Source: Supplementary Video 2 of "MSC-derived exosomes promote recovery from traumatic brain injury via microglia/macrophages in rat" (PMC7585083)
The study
The authors collect exosomes (small secreted vesicles) from human adipose mesenchymal stem cells, inject them into a brain ventricle of rats with a weight-drop head injury, and study recovery, where the exosomes go and which cells take them up, in the animal and in culture.

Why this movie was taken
It is one of five videos of the culture uptake experiment. Adult rat cortical neurons were cultured for 14-20 days until glia appeared, giving a mix of neurons, astrocytes, microglia/macrophages and oligodendrocytes. Exosomes labelled with the red dye CM-DiI were added and the culture was imaged for 24 h on a Cytation 5 reader. Single panel: grey is transmitted light, red is DiI fluorescence. No cell-type marker is shown. White circles mark selected cells; the available text does not say which type they are, or how the five videos differ. Printed clock 0:00:00 to 24:00:00, 23 frames. Scale bar 300 µm.

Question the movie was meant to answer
Does exosome dye signal become associated with cells in the mixed culture over 24 h, and if so, which cells and when?

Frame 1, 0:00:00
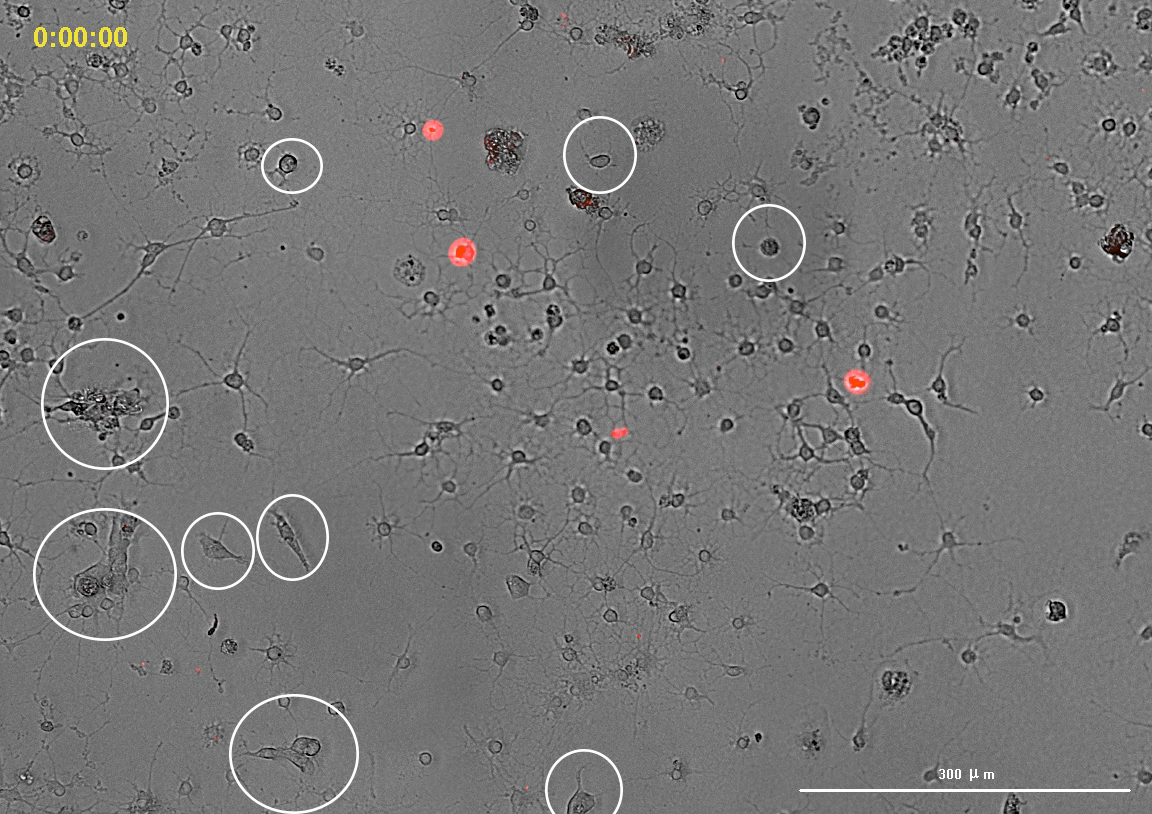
This is a mixed cortical culture in which neurons share the dish with glia, and the experiment asks which of them take up vesicles shed by stem cells. Most cells here have small rounded bodies and thin branching processes, many meeting in a loose network, as expected of neurons, although some could be process-bearing glia. Other cells, including circled spindle-shaped and flattened ones, look more like glia, possibly microglia or macrophages, but without markers that is a guess from shape. Granular clumps are probably dead cells and debris, which phagocytes could clear.

In other systems, cells internalise exosomes by endocytosis, macropinocytosis or phagocytosis, then pass them to endosomes and lysosomes. Single exosomes, roughly 100 nm across, are too small to resolve here, so cells should become visible only as they accumulate dye. CM-DiI reports labelled lipid, not intact vesicles or delivered cargo.

At clock zero, uptake is barely evident: the circled cells carry little or no DiI. The strongest signal sits in a few isolated foci up to about 25 µm wide, probably aggregated exosomes or dye, or stained rounded cells or debris. Faint signal in several clumps may be adsorbed dye or autofluorescence, giving a baseline for later gains.

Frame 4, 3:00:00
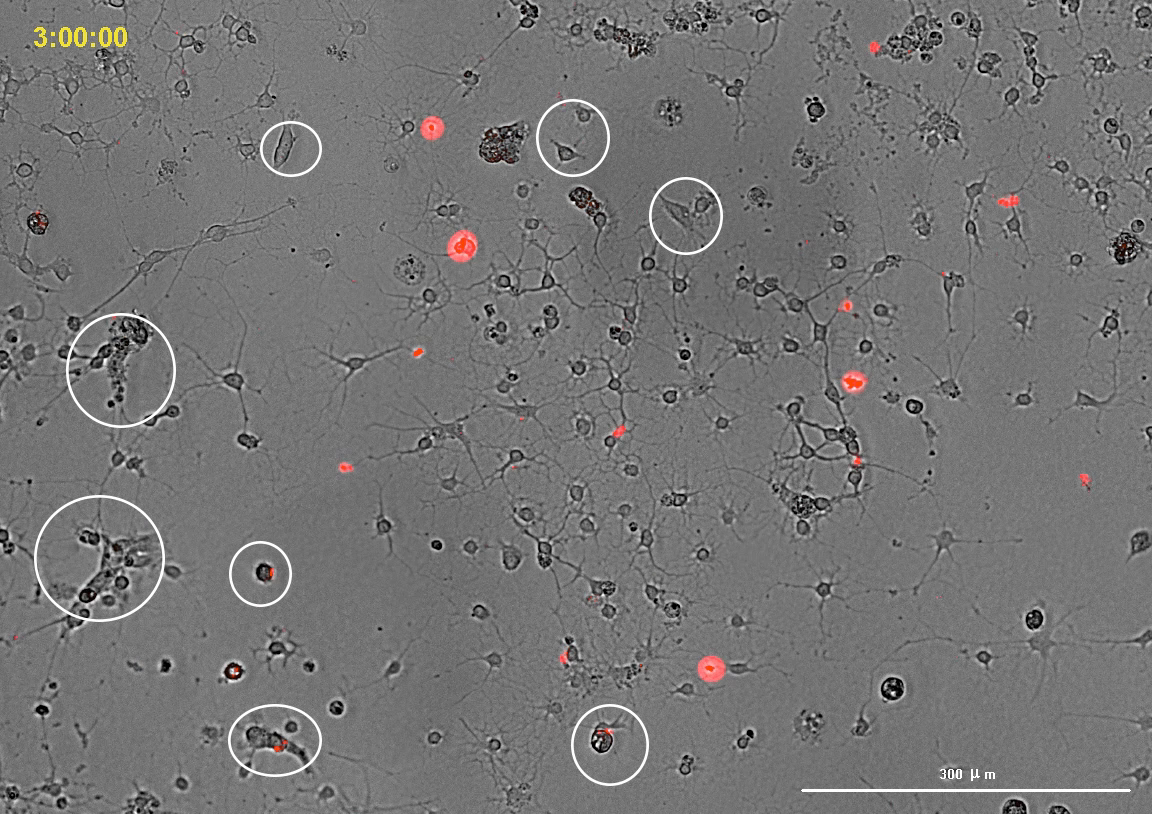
Motile cells are now the first to acquire DiI, while most branched, neuron-like cells around them keep their positions and show no clear gain in their cell bodies. Between 1 and 2 h, a circled flattened cell becomes compact and gains distinct DiI foci, which it retains at 3 h; a nearby uncircled cell also becomes positive by 2 h. The circled spindle beside the first cell is no longer separate at 3 h, so it crawled off or joined it. The granular cluster holds a focus at 1-2 h but has lost most of it by 3 h, as a loosely attached deposit would. At the lower edge, two circled sites first show DiI at or beside their cells at 2 h, then clearly over them at 3 h.

Other circled cells switch between rounded and spindle forms without obvious dye, and one travels roughly 90 µm in 3 h. Such crawling strengthens the microglia/macrophage guess, yet motility alone does not decide uptake: a small branched cell also crawls about 55 µm between 1 and 3 h and stays unlabelled. The phagocyte-like cells probably meet settled vesicle aggregates and engulf them, though surface attachment or stress-related compaction remains possible. Many new isolated foci stay fixed from 1 h, some against neurites, suggesting deposited aggregates rather than neuronal uptake.

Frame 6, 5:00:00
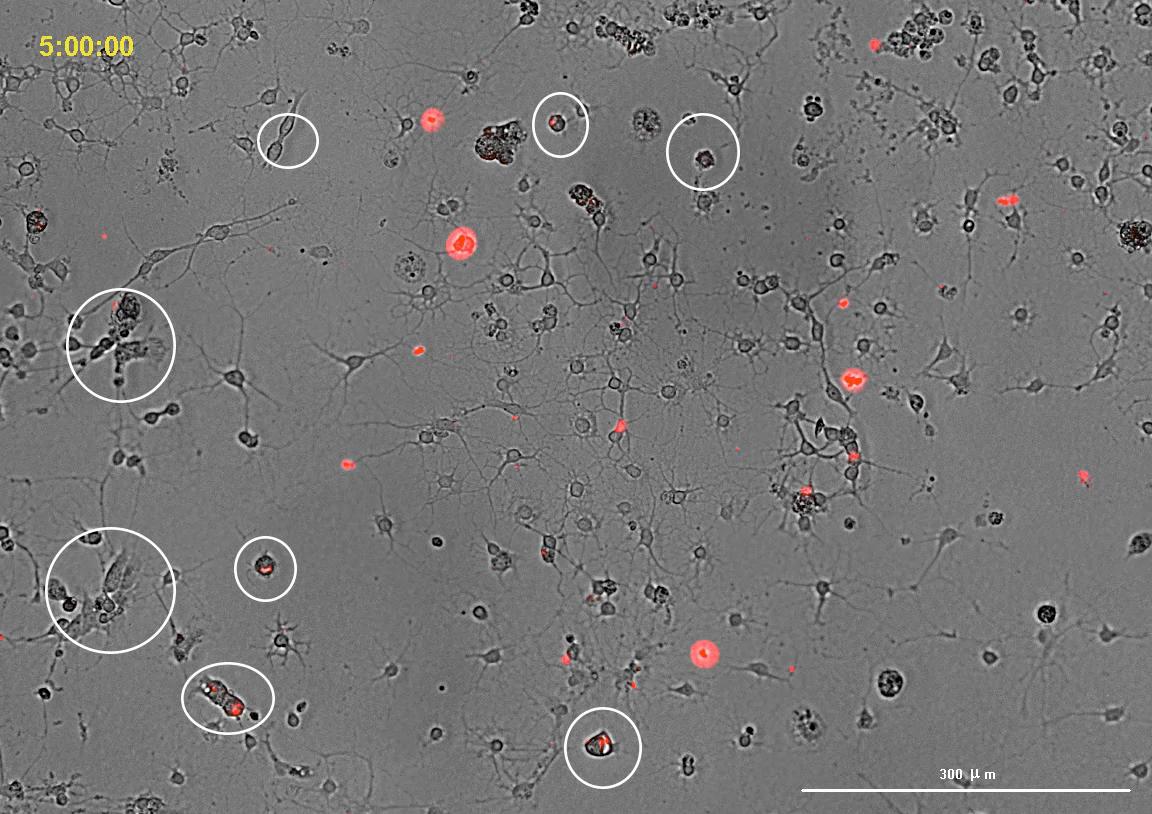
The motile, glia-like cells keep accumulating DiI, now including two that looked unlabelled at 3 h. In the upper culture, one shortens by 4 h with a trace of dye and is compact and clearly positive at 5 h; its neighbour is still spread at 4 h, then compact and weakly positive. Dye gain thus coincides with compaction, perhaps because cells retract around engulfed material, although rounding also thickens them and concentrates signal. The third circled upper cell, one spindle at 3 h, is two similar ovals joined end to end at 4-5 h, both unlabelled. It probably divided, although a second cell could have crawled up to it.

At the lower edge, the elongated cells extend up to the formerly uncircled positive cell by 4 h; at 5 h two closely apposed, DiI-bearing bodies lie tens of micrometres away. Such movement argues against compaction being simply death. In the first positive cell, signal moves from the margin to over the body, fitting internalisation, though rotation could do this.

Large glia-like clusters remodel with little dye gain. Most neuron-like bodies remain negative; one gains a small focus, possibly just adherent.

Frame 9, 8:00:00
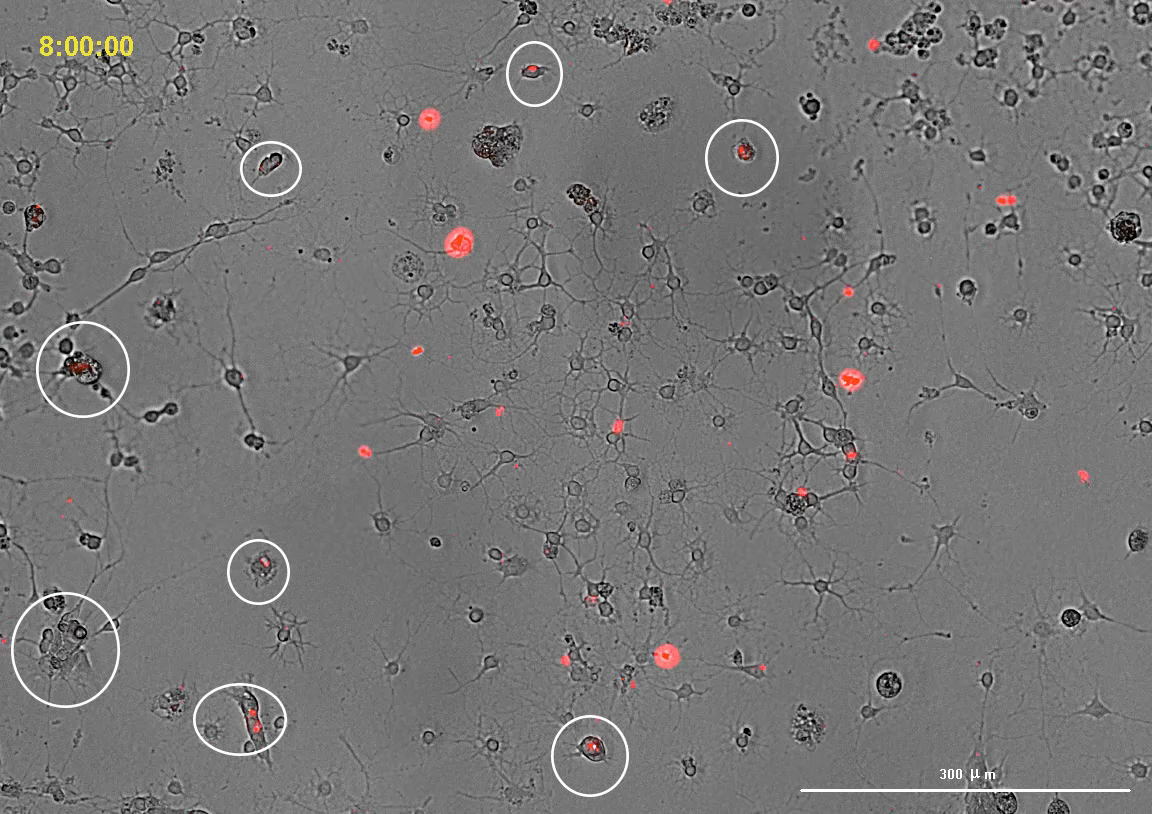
The phagocyte-like cells now hold on to DiI while they crawl and change shape, which favours internalisation over loose sticking. The first positive cell flattens again by 7-8 h, extending ruffled margins with a focus still over its body, and the positive upper cell stretches into a spindle and carries its dye about 50 µm. Compaction is therefore reversible, unlike death. At the lower edge, the two apposed bodies share one outline by 6 h, with several foci, and lengthen again by 8 h; they may have overlapped, fused or engulfed one another.

One of the large clusters, with only a marginal focus at 5 h, yields a compact, granular cell with dye along its edge at 7 h and over its body at 8 h. It probably engulfed a deposit that lay beside it earlier, although it could overlie it.

Shape also affects detection: the weakly positive upper neighbour shows almost no dye when spread at 7 h but is distinctly positive when compact at 8 h. The joined upper pair, unlabelled at 5 h, shows its first faint specks at 7-8 h as it shortens. The other large cluster and most neuron-like bodies remain negative. Two isolated foci shift by about 20 and 35 µm, so not all deposits are firmly fixed.

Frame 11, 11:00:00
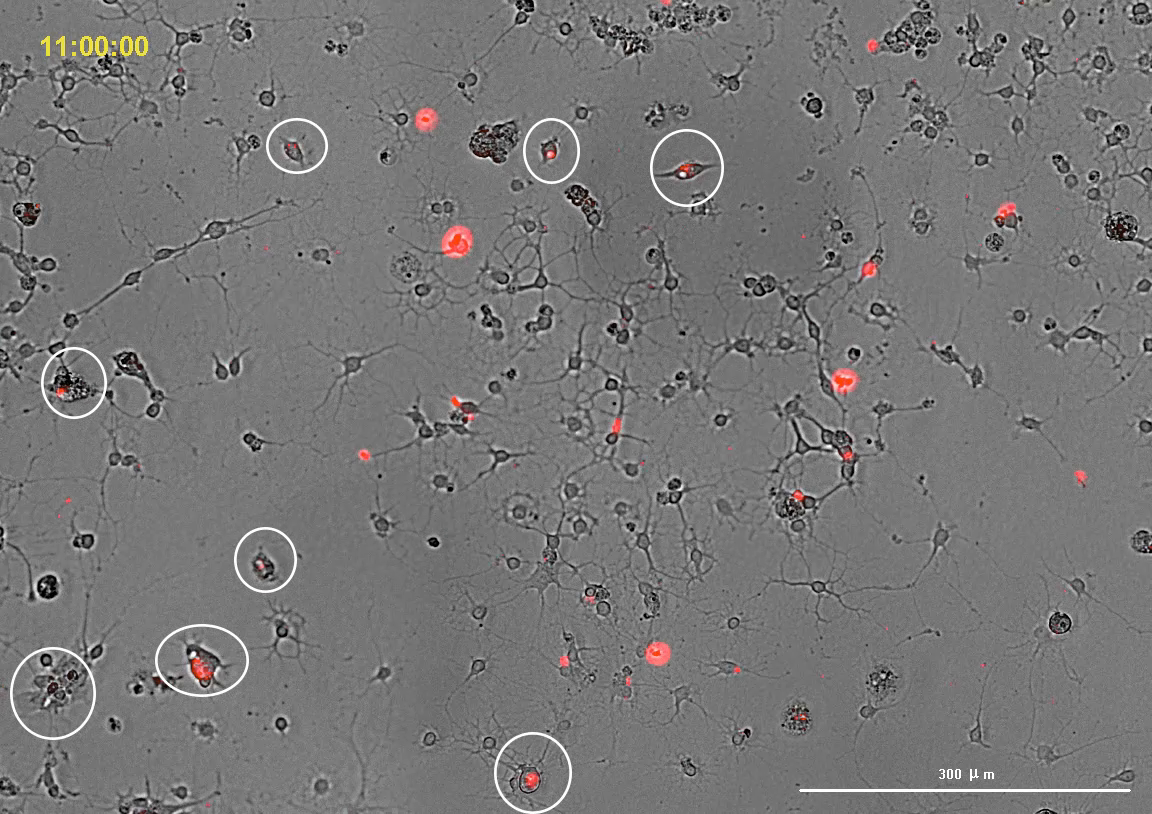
The phagocyte-like cells enlarge their DiI load while still crawling, which favours genuine accumulation. At the lower edge, the elongated body with separate foci is compact and largely filled with signal by 10 h, with about three times its 8 h total, and is still bright at 11 h. Engulfed material may have been gathered into a larger phagosomal or lysosomal compartment, and more may have been added, though rounding also concentrates dye. A separate granular cell with a trace of dye, which had been approaching since 5 h, now lies beside it.

The two positive upper cells and the other lower-edge cell each carry dye roughly 55-80 µm. One upper cell, detectable earlier mainly when compact, is now clearly positive as a spindle, so shape alone no longer explains its signal. The joined upper pair lies side by side at 10 h with specks near their contact; by 11 h a single weakly positive cell remains in the circle. A spread uncircled granular cell first shows clear DiI at 11 h. The negative cluster shows at most a trace.

Most neuron-like bodies remain negative. Two isolated foci shift onto or against neuron-like cells by 10 h, which could be adhesion of mobile deposits rather than uptake.

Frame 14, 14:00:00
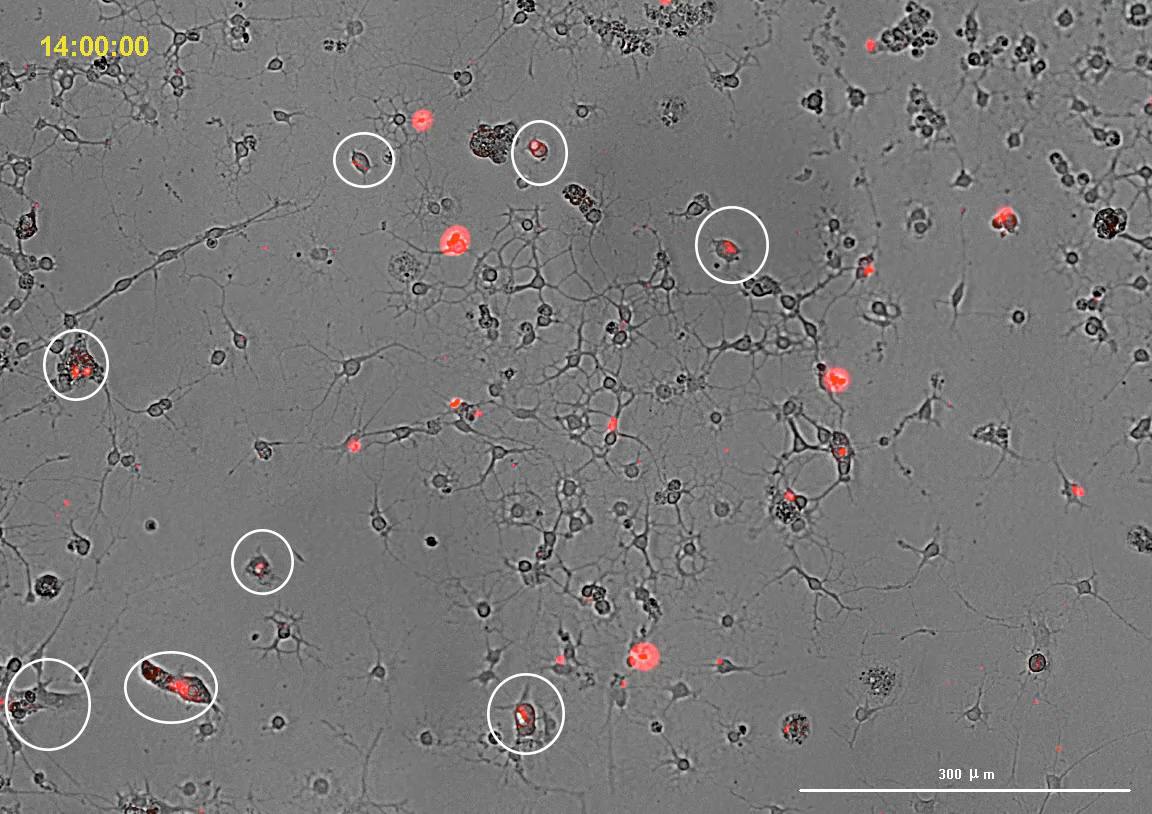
The phagocyte-like cells keep redistributing and adding to their DiI, and the late-starting clusters now join in. In the granular cell that earlier took up a neighbouring deposit, one focus becomes several across the body by 14 h. This could be further engulfment or dispersal into more phagosomes or lysosomes, but a granular neighbour spreads against it at 12-13 h and is no longer separate at 14 h, so it may have contributed dye. The formerly negative large cluster opens into a broad, flat sheet with small foci among its rounded bodies from 12-13 h, so its uptake, if real, is late.

At the lower edge, the granular cell now carries distinct foci of its own, lies apart from the bright one at 12-13 h and joins it end to end by 14 h. It was already separate before the bright body compacted, so it cannot show whether that body arose by fusion or engulfment. One upper cell crawls roughly 65-70 µm per hour after 12 h, dim while spread, distinct again when compact.

A branched cell meets a deposit that had stayed in place since 1 h, and another branched body lies against a second deposit, showing contact rather than accumulation.

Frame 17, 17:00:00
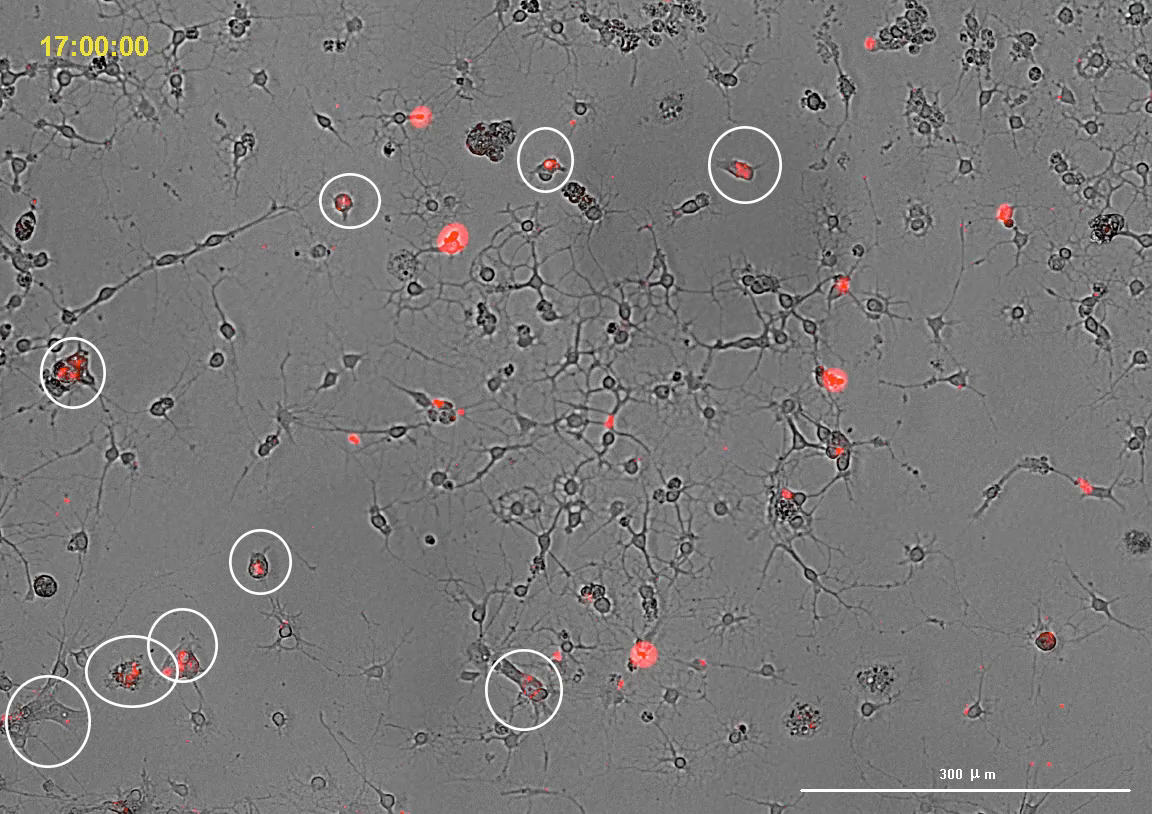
The phagocyte-like cells handle their DiI load through close contact as well as crawling. At the lower edge, the bright cell and its granular partner lie compacted together at 15 h, remain linked by dye-bearing material at 16 h, then separate by 17 h, each with several foci. The granular cell's signal is clearer than at 14 h, so they may have shared a deposit or passed material between them, but the partner already carried weak dye.

One upper cell crawls about 60 µm in the first hour and spreads into a star, yet keeps nearly all its signal, then gains more by 17 h: its load no longer depends on shape. The late upper cell roughly triples its signal as it rounds up. The granular cluster's foci become broader patches, favouring accumulation or overlap of loaded cells.

An uncircled rounded body, faintly positive at 14 h, is distinctly positive by 17 h; it overlaps branching processes, so it could be a neuron or a glial cell.

Small branched cells treat deposits differently. One moves away and leaves its deposit behind, whereas another drags a long-fixed deposit almost 50 µm in an hour on its outside. Both look like adhesion rather than uptake; the cells might be migrating precursors.

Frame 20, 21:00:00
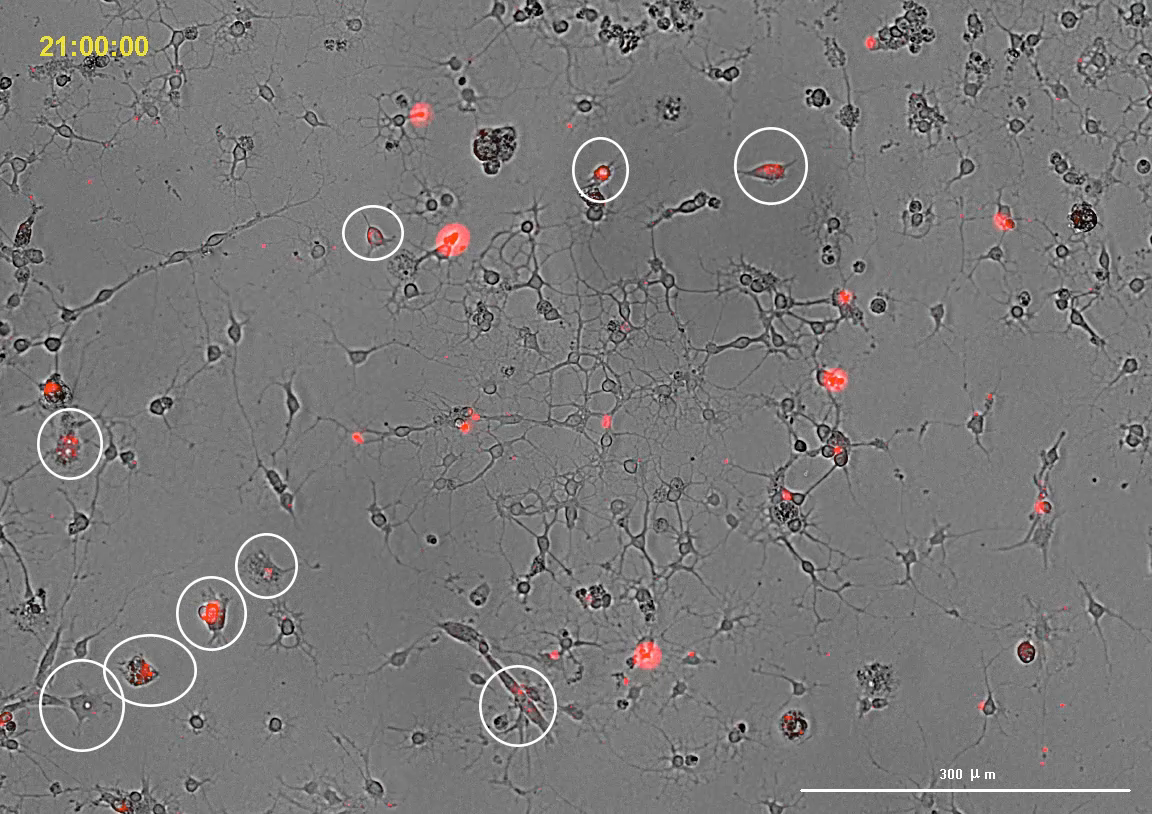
A phagocyte-like cell now sweeps up a deposit in view. The granular cluster begins to resolve at 18 h into a bright compact cell and a spreading one. At 20 h the spreading cell reaches out to an isolated focus that had lain fixed since 7 h; by 21 h the focus is gone and the cell has drawn back, well loaded. Engulfment is the likely reading, although the cell could have dragged the deposit away on its surface. The two lie about 55 µm apart at 21 h, both positive, so some of the broad signal I read as accumulation came from overlapping cells.

The opened sheet also separates: a flat, star-shaped cell carries at most a trace of DiI, while compact bodies beside it hold most of the signal, so its late uptake looks selective. The bright lower cell moves farther from its granular partner, both still loaded, and the three upper cells keep their dye as they crawl and reshape.

The ambiguous rounded body shifts off the branched cell beneath it by 21 h, making a phagocyte-like cell likelier than a neuron. The uncircled granular cell, positive since 11 h, dims when spread at 17-18 h and brightens again when compact. Most neuron-like bodies remain negative.

